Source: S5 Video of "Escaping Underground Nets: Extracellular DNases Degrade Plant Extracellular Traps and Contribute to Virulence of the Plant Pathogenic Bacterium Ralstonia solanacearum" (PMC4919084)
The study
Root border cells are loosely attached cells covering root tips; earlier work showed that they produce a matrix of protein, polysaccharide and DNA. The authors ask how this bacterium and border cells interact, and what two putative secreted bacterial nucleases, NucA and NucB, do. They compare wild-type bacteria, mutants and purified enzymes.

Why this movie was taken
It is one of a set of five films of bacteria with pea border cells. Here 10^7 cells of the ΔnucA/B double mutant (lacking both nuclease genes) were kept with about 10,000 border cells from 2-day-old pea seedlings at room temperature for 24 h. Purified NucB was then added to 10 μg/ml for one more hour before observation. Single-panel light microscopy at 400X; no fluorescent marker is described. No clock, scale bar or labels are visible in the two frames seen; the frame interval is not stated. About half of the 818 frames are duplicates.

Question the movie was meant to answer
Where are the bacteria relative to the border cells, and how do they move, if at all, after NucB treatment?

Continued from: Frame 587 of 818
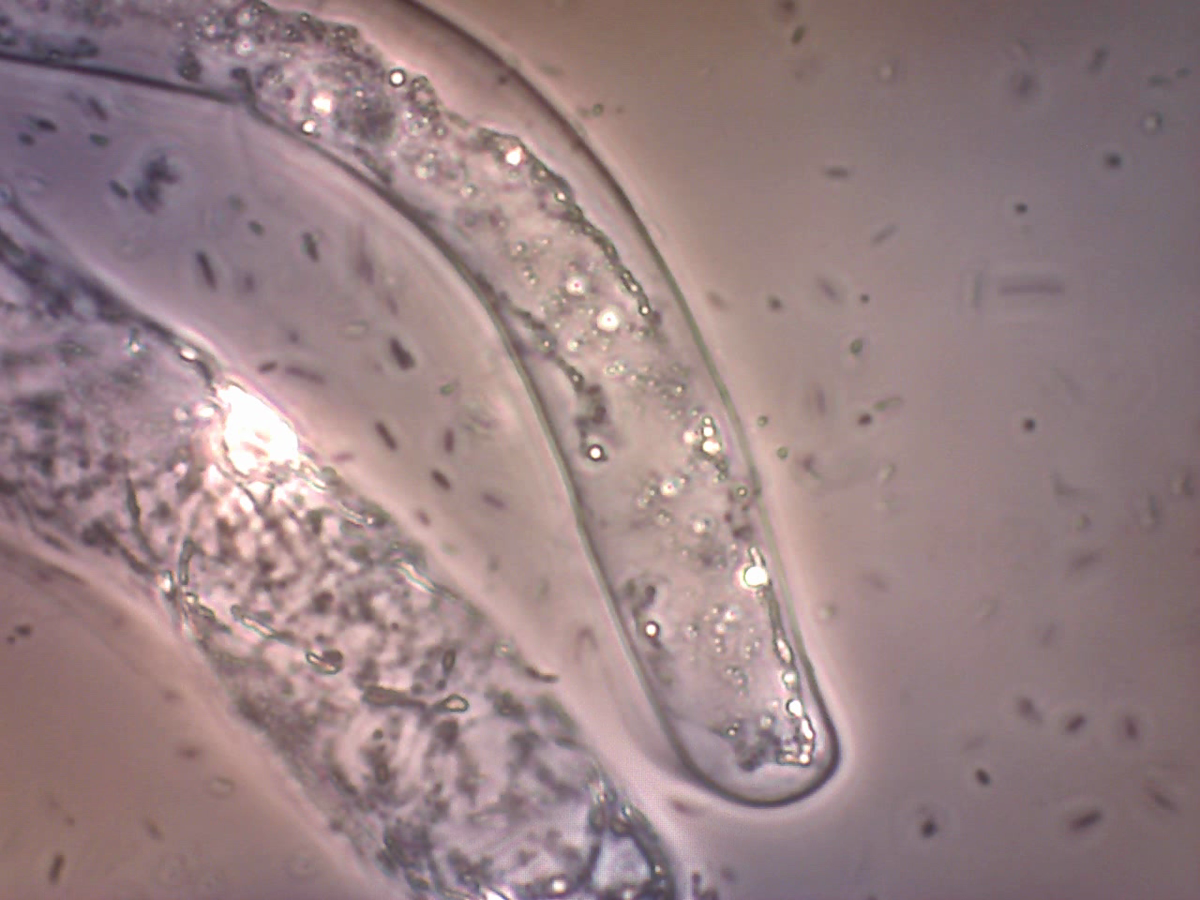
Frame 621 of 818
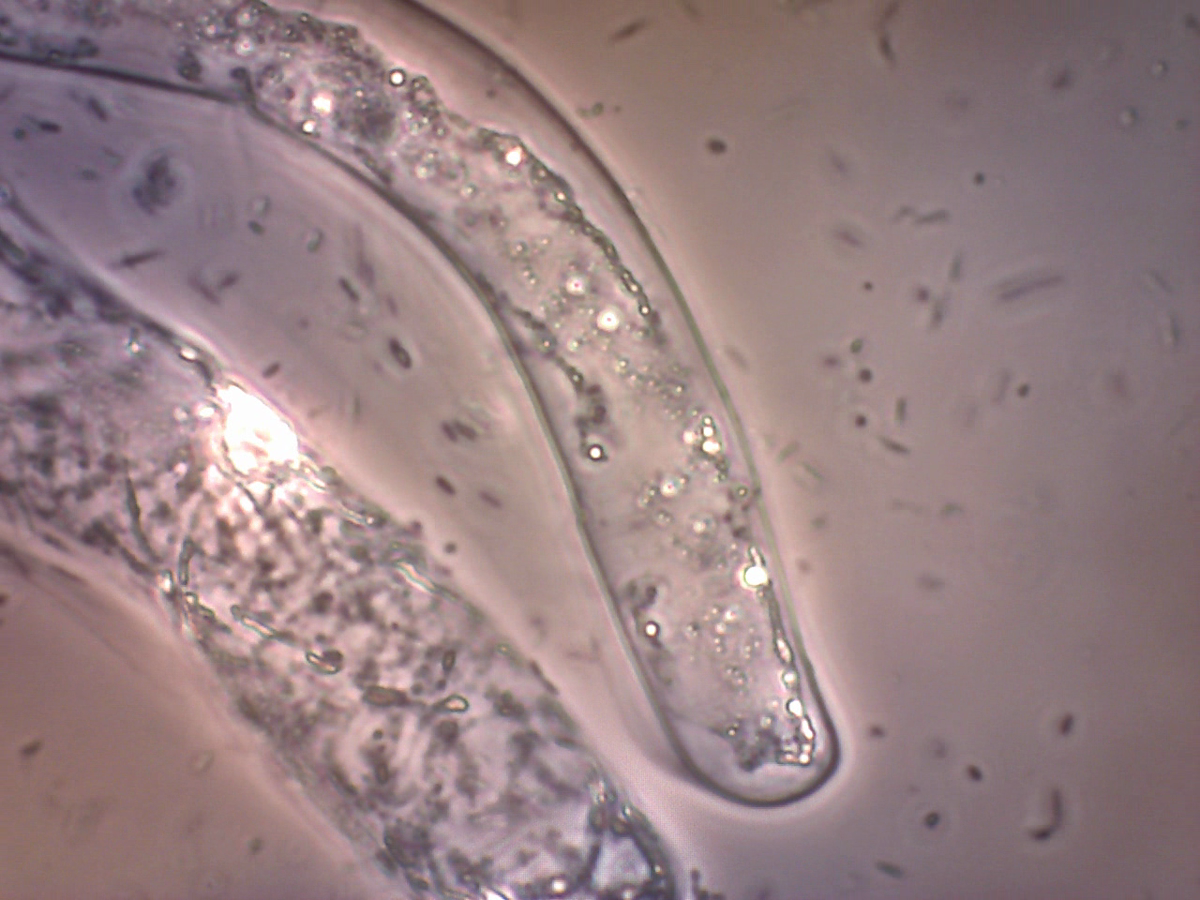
A cell that looked tethered now comes loose, so some holds near the pea cells are breakable. The rod that settled in mid-gap beside a small body swings through level and steep angles, then blurs and appears to move off toward the large clump late in the interval, while the small body stays. Such swinging before release fits a single-point link, perhaps residual matrix or weak adhesion to glass. In the open medium, the rod that had been pivoting against the held oval cell also separates from it, though the oval cell keeps its place.

The dark body on the mottled cell's margin does not leave. It turns to lie more closely along the edge, where it is harder to tell apart, so a hinged flap of debris remains as likely as a tethered bacterium.

Capture also occurs. Farther along the gap, a dark body approaches a pivoting rod and the two lie side by side to the end, while a separate neighbouring rod leaves. Two more rods just beyond keep their places, so flow is not clearing the gap.

The former beaded row keeps reorienting and ends forked. Outside, rods thicken locally near the outer wall without coating it.

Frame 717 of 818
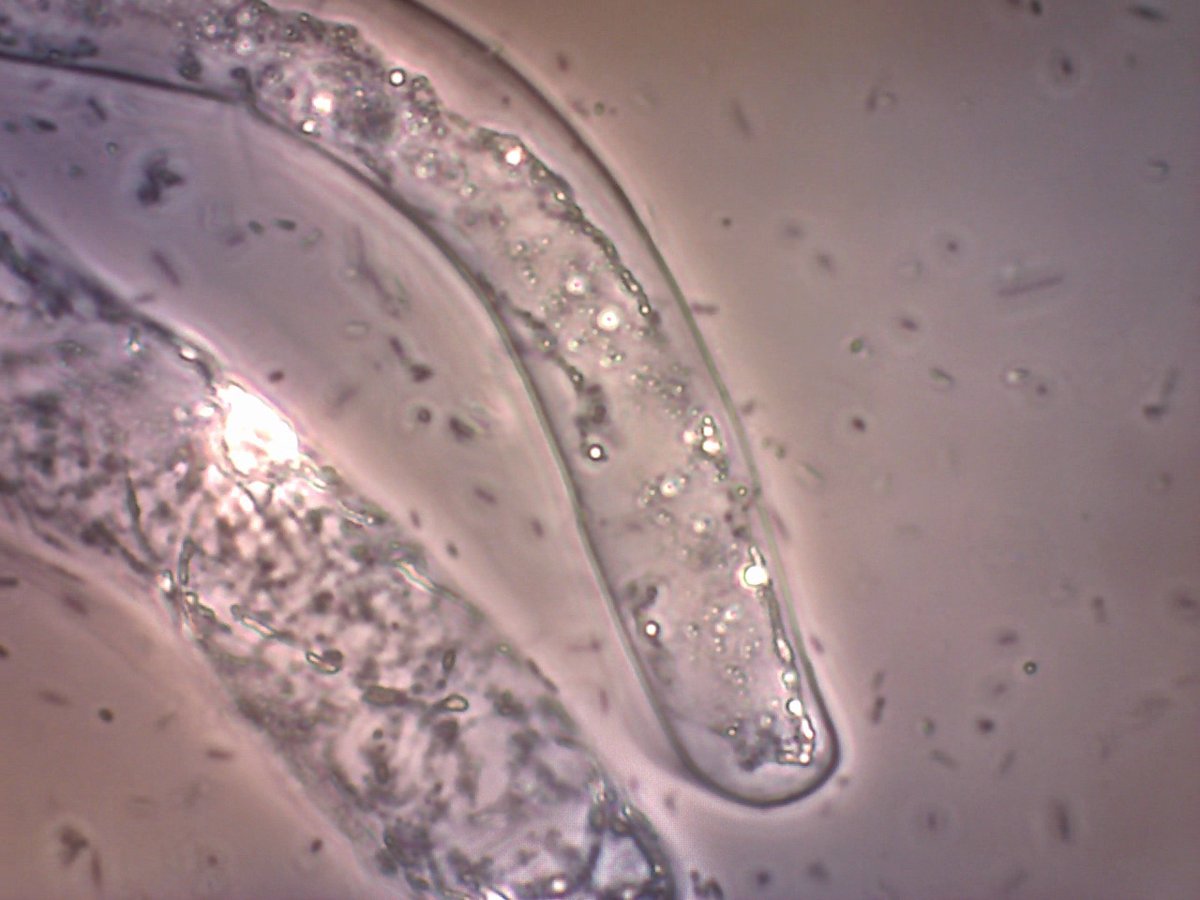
The holds in the gap between the pea cells remain local and breakable, while the space around them stays open to the nuclease mutants. Of the two rods that had kept their places farthest along the gap, one stays through about half the interval and is then lost, while its neighbour and a small dot nearby remain. A local current would be unlikely to take just one, so detachment or loss of focus is likelier.

The mid-gap group changes from compact to a bent, many-armed outline and back to a wedge without moving off, and a small body at the mottled cell's margin looks rod-like, then round. Both fit flexible anchoring, by residual matrix, exopolysaccharide or glass. Rods farther up the gap are mostly replaced between samples, and several rods seen together beyond the tip are then gone, which favours swimming.

A few bodies now lie along the outer wall, but no coat forms. The large clump and the swinging long rod or chain persist, and neither pea cell changes.

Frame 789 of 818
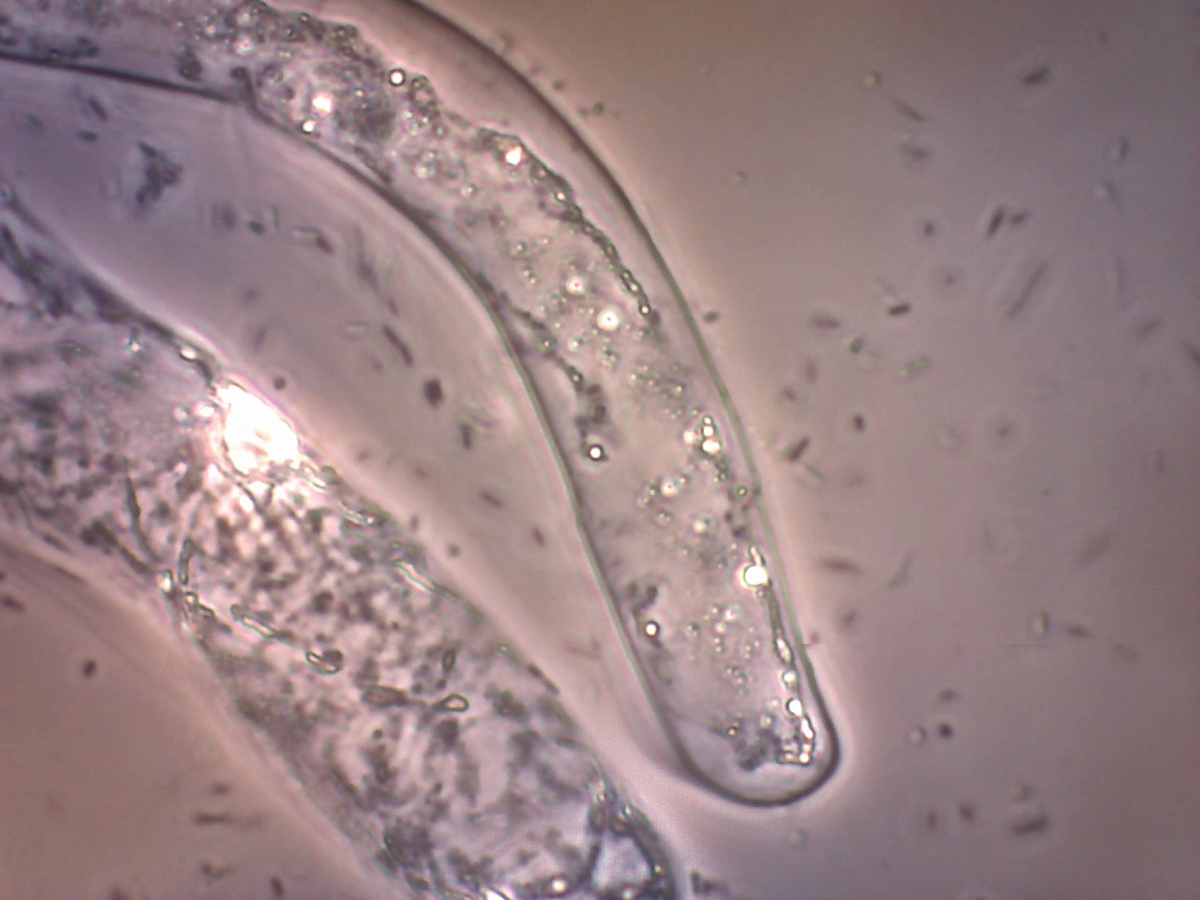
The nuclease mutants still move freely around the pea cells, and this interval shows that the weak holds are not confined to pea cell surfaces. In the open medium, well clear of the outer wall, one rod stays in place while turning repeatedly between steep and shallow, then shifts about a body length at the end. Two small bodies near it barely move, and farther out the long rod or chain swings from nearly level to upright. Adhesion to glass would explain such holds more simply than border cell matrix, although released strands of matrix could also reach that far.

Most other rods are replaced between samples, while a small round body creeps slowly along the curved cell and loses focus, so swimming still seems likely. In the gap, two dark rods come up beside the large clump and are soon gone. At the wall the pale rod remains as a few rods collect beside it, without forming a coat. Neither pea cell changes.

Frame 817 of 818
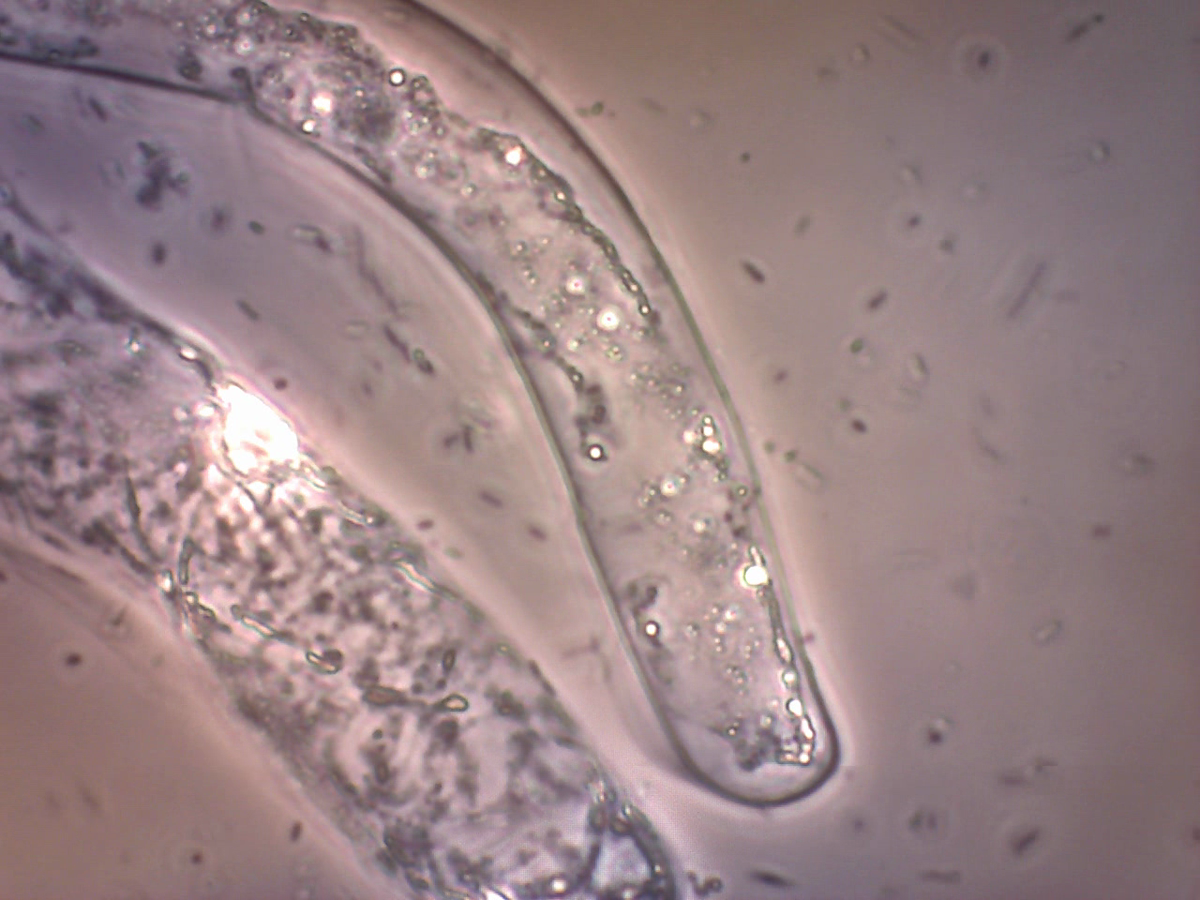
The film ends with the nuclease mutants still mostly free around the pea cells. Rods in the open medium are replaced between samples, some blurred, while stationary bodies lie among them, so swimming remains likely and bulk flow does not explain the turnover.

The held minority also persists. The long rod or chain swings upright, then shallow, then steep again on its spot. Other rods overlap or touch it along the way, but none is there at the end, so contact did not recruit them. The rod pivoting in the open medium stays put, and a pale body farther out tilts late, also without leaving. In the gap, the large clump remains, the mid-gap group spreads into several arms, and a dark body now lies at the end of the nearby row.

No coat has formed on the walls, and neither pea cell changes. NucB opening of the DNA matrix would fit this mobility, but this film lacks an untreated comparison, and glass adhesion could explain some holds.

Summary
Pea border cells are known to release a matrix containing DNA that can entangle microbes, and secreted nucleases could cut bacteria free. Here *Ralstonia* lacking NucA and NucB had received NucB before filming, so the movie shows the state afterwards, not the release itself. Times are frame numbers because the interval is unknown.

From frame 1 to 817, most bacteria were dispersed and exchanged places around both pea cells, probably by flagellar swimming plus Brownian motion, over a weak shared current along the curved cell. A minority stayed held but often pivoted. The long rod or chain kept its spot throughout, and a clump persisted between the pea cells. An aggregate crossed the medium at roughly half to two-thirds of a body length per frame, touched the curved cell's outer wall at about 170 and left again. A drifting cell came to rest in the open medium by about 381 and stayed to the end; a rod pivoted against or close beside it from about 441 until near 600. A rod held in mid-gap from about 515 left near 610. From about 540 onward roughly twice as many moving rods occupied the gap, yet no coat formed on the walls. The curved cell's retracted protoplast and its mottled neighbour did not visibly change.

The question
The movie answers this largely for location and partly for movement. Most bacteria lie free in the medium and in the gap between the pea cells, with few at the walls and no dense swarm. In the open medium only about one in eight detected bodies is still in the same place 50 distinct frames later, against about a third in the gap (chance, about 3%). A minority pivots in place or is released (607–615). Swimming is likely, but single swimmers could not be followed or timed. Whether NucB caused this freedom is supported only by comparison between films: in the companion film of the same mutant without enzyme, about seven in ten bodies keep their places, in a swarm standing a few rod lengths off the wall, whereas the wild type at 24 h and the NucA-treated mutant are mobile like this one. Each film is a single field with different pea cells, the matrix is unlabelled, and glass could hold some cells.

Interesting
1. The long rod or chain pivots on one spot throughout, well away from the walls. It could be undivided or linked cells held at one point. I am confident of the pivoting, but not of the anchor. Membrane and DNA stains, refocusing on the glass, and non-flagellated mutants or coated glass would test this.

2. The clump between the pea cells changes shape and visitors come and go, but it neither disperses nor visibly grows. NucB-resistant exopolysaccharide might bind it. Persistence is clear; the glue is a guess. Exopolysaccharide and DNA stains, an exopolysaccharide mutant and fresh nuclease would help.

3. Bacteria build no coat on pea cells that look stressed or declining, although more of them occupy the gap after about 540. A similarly shrunken cell in the untreated film is surrounded by a still swarm, so decline alone does not explain the difference. NucB may have removed the means of retention, or attractants may be weak or evenly mixed after 24 h. The absence of a coat or swarm is clear in this field; the cause is uncertain. Viability stains, tracking beside fresh border cells, chemotaxis mutants and heat-inactivated NucB could separate these.

